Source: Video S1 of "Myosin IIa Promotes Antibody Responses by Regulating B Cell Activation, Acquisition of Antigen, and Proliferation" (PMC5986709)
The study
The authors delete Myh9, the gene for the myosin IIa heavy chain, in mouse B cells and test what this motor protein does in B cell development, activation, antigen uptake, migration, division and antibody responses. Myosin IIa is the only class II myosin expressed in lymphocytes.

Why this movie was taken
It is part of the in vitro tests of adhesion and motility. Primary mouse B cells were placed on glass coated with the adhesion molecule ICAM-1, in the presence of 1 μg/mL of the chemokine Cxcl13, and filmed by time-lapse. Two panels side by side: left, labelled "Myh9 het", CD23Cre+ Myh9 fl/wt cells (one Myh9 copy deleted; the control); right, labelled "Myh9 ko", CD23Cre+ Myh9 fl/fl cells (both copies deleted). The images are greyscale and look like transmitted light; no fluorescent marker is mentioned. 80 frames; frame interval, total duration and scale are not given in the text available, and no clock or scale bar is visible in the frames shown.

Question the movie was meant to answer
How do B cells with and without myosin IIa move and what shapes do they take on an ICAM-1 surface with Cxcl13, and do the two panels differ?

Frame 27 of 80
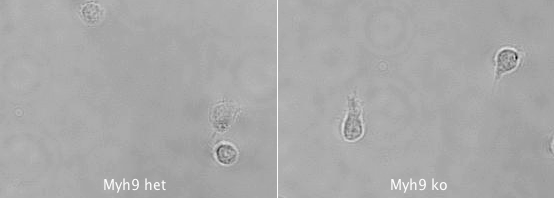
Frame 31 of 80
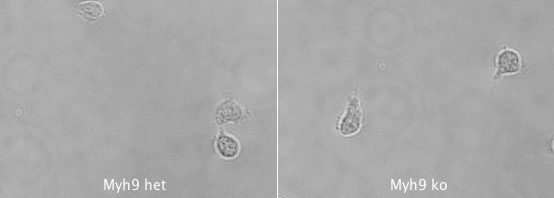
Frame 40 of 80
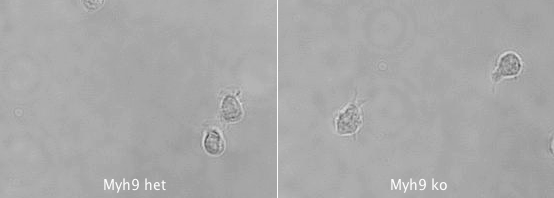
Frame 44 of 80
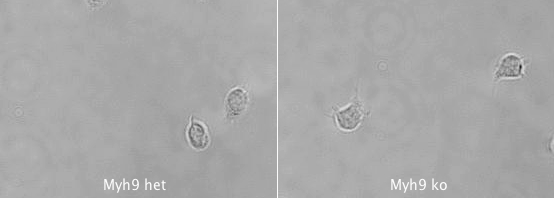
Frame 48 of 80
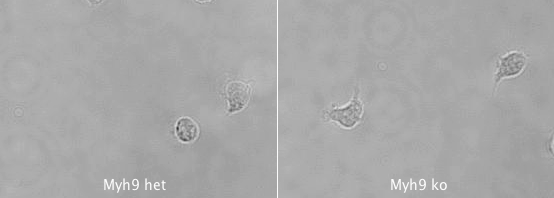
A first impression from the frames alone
Knockout tail tip looks protrusive, like a second front. Seen: the end of the tail sprouts fine projections when the column is thick (27-31) and again when it frays into knobs and fine branches (75-80). A passive rear under tension should be smooth and tapering. Inference: without myosin IIa the cell may not suppress actin growth at its rear, so the tail may be a competing front as well as a stuck uropod. The low net travel would then come partly from a tug between two fronts. Contraction at the rear is known to help keep leukocytes to one front.

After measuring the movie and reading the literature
Motor-less B cell's tail shrinks and regrows
In one of two filmed mouse B cells lacking myosin IIa, the tail shrank and regrew up to three times and carried fine side projections, but the movie cannot show whether the tail acts as a second front or simply refills along a stuck fibre.

The claim that would matter, that the tail is a second front, cannot be tested here: there is no actin, Rac or uropod marker, no second movie, and only one cell shows the effect. The two indirect tests available came out mixed or negative.

What is seen holds. The tail end of the first knockout cell is rough and bears fine projections at about 26-31 and again at 73-80. Drift of a dust speck is at most about 0.25 px and its contrast is steady.

The tail also shrinks and regrows. Its area beyond a fixed line goes from about 60 px to 19, 141, 46, 209, 72 and 248. That is three regrowths if a swing of a quarter of the maximum counts, two if 40% is required. The faint tip ends 7-15 px past its first position, at the lowest threshold. So this tail is not an inert stretched rear. The second knockout cell rises and falls once while the whole cell shifts: 1 of 2 cells.

Is it growing, or refilling a stuck fibre? A thin line lies close to the old tip before 3 of 3 regrowths. Further out it is convincing before one of three, weak before another, and not shown before the first. A side fibre reappears at nearly the same place three times. This favours anchored fibres for the third regrowth and leaves the first open to new protrusion.

The opposite edge mostly withdraws while the tail grows and advances at 55-63 while it shrinks, but at 33-37 the tail shrinks without that edge advancing. The coupling is not significant in one cell (p 0.10-0.16), and which end moves first changes between halves of the movie. A tug between two fronts and passive shuttling are therefore not separated.

Fine projections by themselves are not a knockout feature: het cells have spikes and trailing fibres.

The source paper reports elongated uropods in this video and concludes that detachment fails. Figure 4 plots speed, not shape; Figure S6 shows normal adhesion. The nearest opened paper shows two leading edges in blebbistatin-treated T cells and, without Mst1, also long uropods on ICAM-1; myosin II is known to keep the neutrophil rear unresponsive. What is left as new is only the repeated regrowth, in one B cell.

Best reading, inferred: an unreleased uropod that refills along anchored fibres, about 50%; a second front, about 30%. LifeAct with CD44 or ERM markers through one cycle, in many cells of both genotypes, would decide.

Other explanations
(a) Actin-driven second front at the tail, about 30%. FOR: the faint tip moves out 8-16 px in the lab frame past its start; the first outgrowth enters rows with no line before it; tip leads body centroid by 1-4 frames (r 0.57-0.70; 95% of circular shifts 0.38-0.63). AGAINST: that centroid may include tail, the independent opposite edge gives no stable lead, no flat lamella is seen, and there is no marker.
(b) Retraction fibres merely exposed as the tail thins, about 10%. FOR: thin lines persist. AGAINST: the column widens at 28-31 and 69-80 when projections are plainest.
(c) Ordinary B-cell spikiness regardless of genotype: likely for the fine projections alone; for the regrowth the het cells have no comparable lasting tail to measure, so untested. About 5-10% as the whole account.
(d) Drift, focus or noise: under 5%.

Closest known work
Nearest: PMC4136924 (opened). Mst1-hypomorph T cells on ICAM-1 form elongated uropods in live DIC, and Mst1-deficient or blebbistatin-treated wild-type T cells form two leading edges. Same: lymphocytes, ICAM-1, weak myosin IIa, long tails, extra fronts. Left as new: repeated shrink and regrowth of one tail, in one Myh9-deleted B cell; not described in the passages read.
PMC8595366 (opened): RhoA/ROCK/myosin II makes the neutrophil-like rear refractory to front signals; a ROCK inhibitor raises rear responses and reversals. Same principle, other cell, stimulated rear.
PMC3808352 (opened): Filamin-A-null neutrophils, low RhoA/myosin activity, unretracted tails with normal polarity; supports a stuck tail.
PMC5863766 (opened): Dictyostelium margin timing; method parallel only.
Jacobelli 2010 and Morin 2008 (cited by the source for T-cell detachment) were not opened.

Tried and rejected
Order of events, opposite edge against tail: lag unstable, p 0.10-0.16. Tip-leads-body passed a shift test but its body measure is not independent. KO2 as a replicate: one rise and fall only, confounded by whole-cell movement. Earlier wording that the second and third regrowths both follow an existing line: too strong; outer rows show it convincingly for the third only and in part. Drift, focus and duplicates rejected. Genotype speed comparison abandoned: het masks merged and tracks broke.

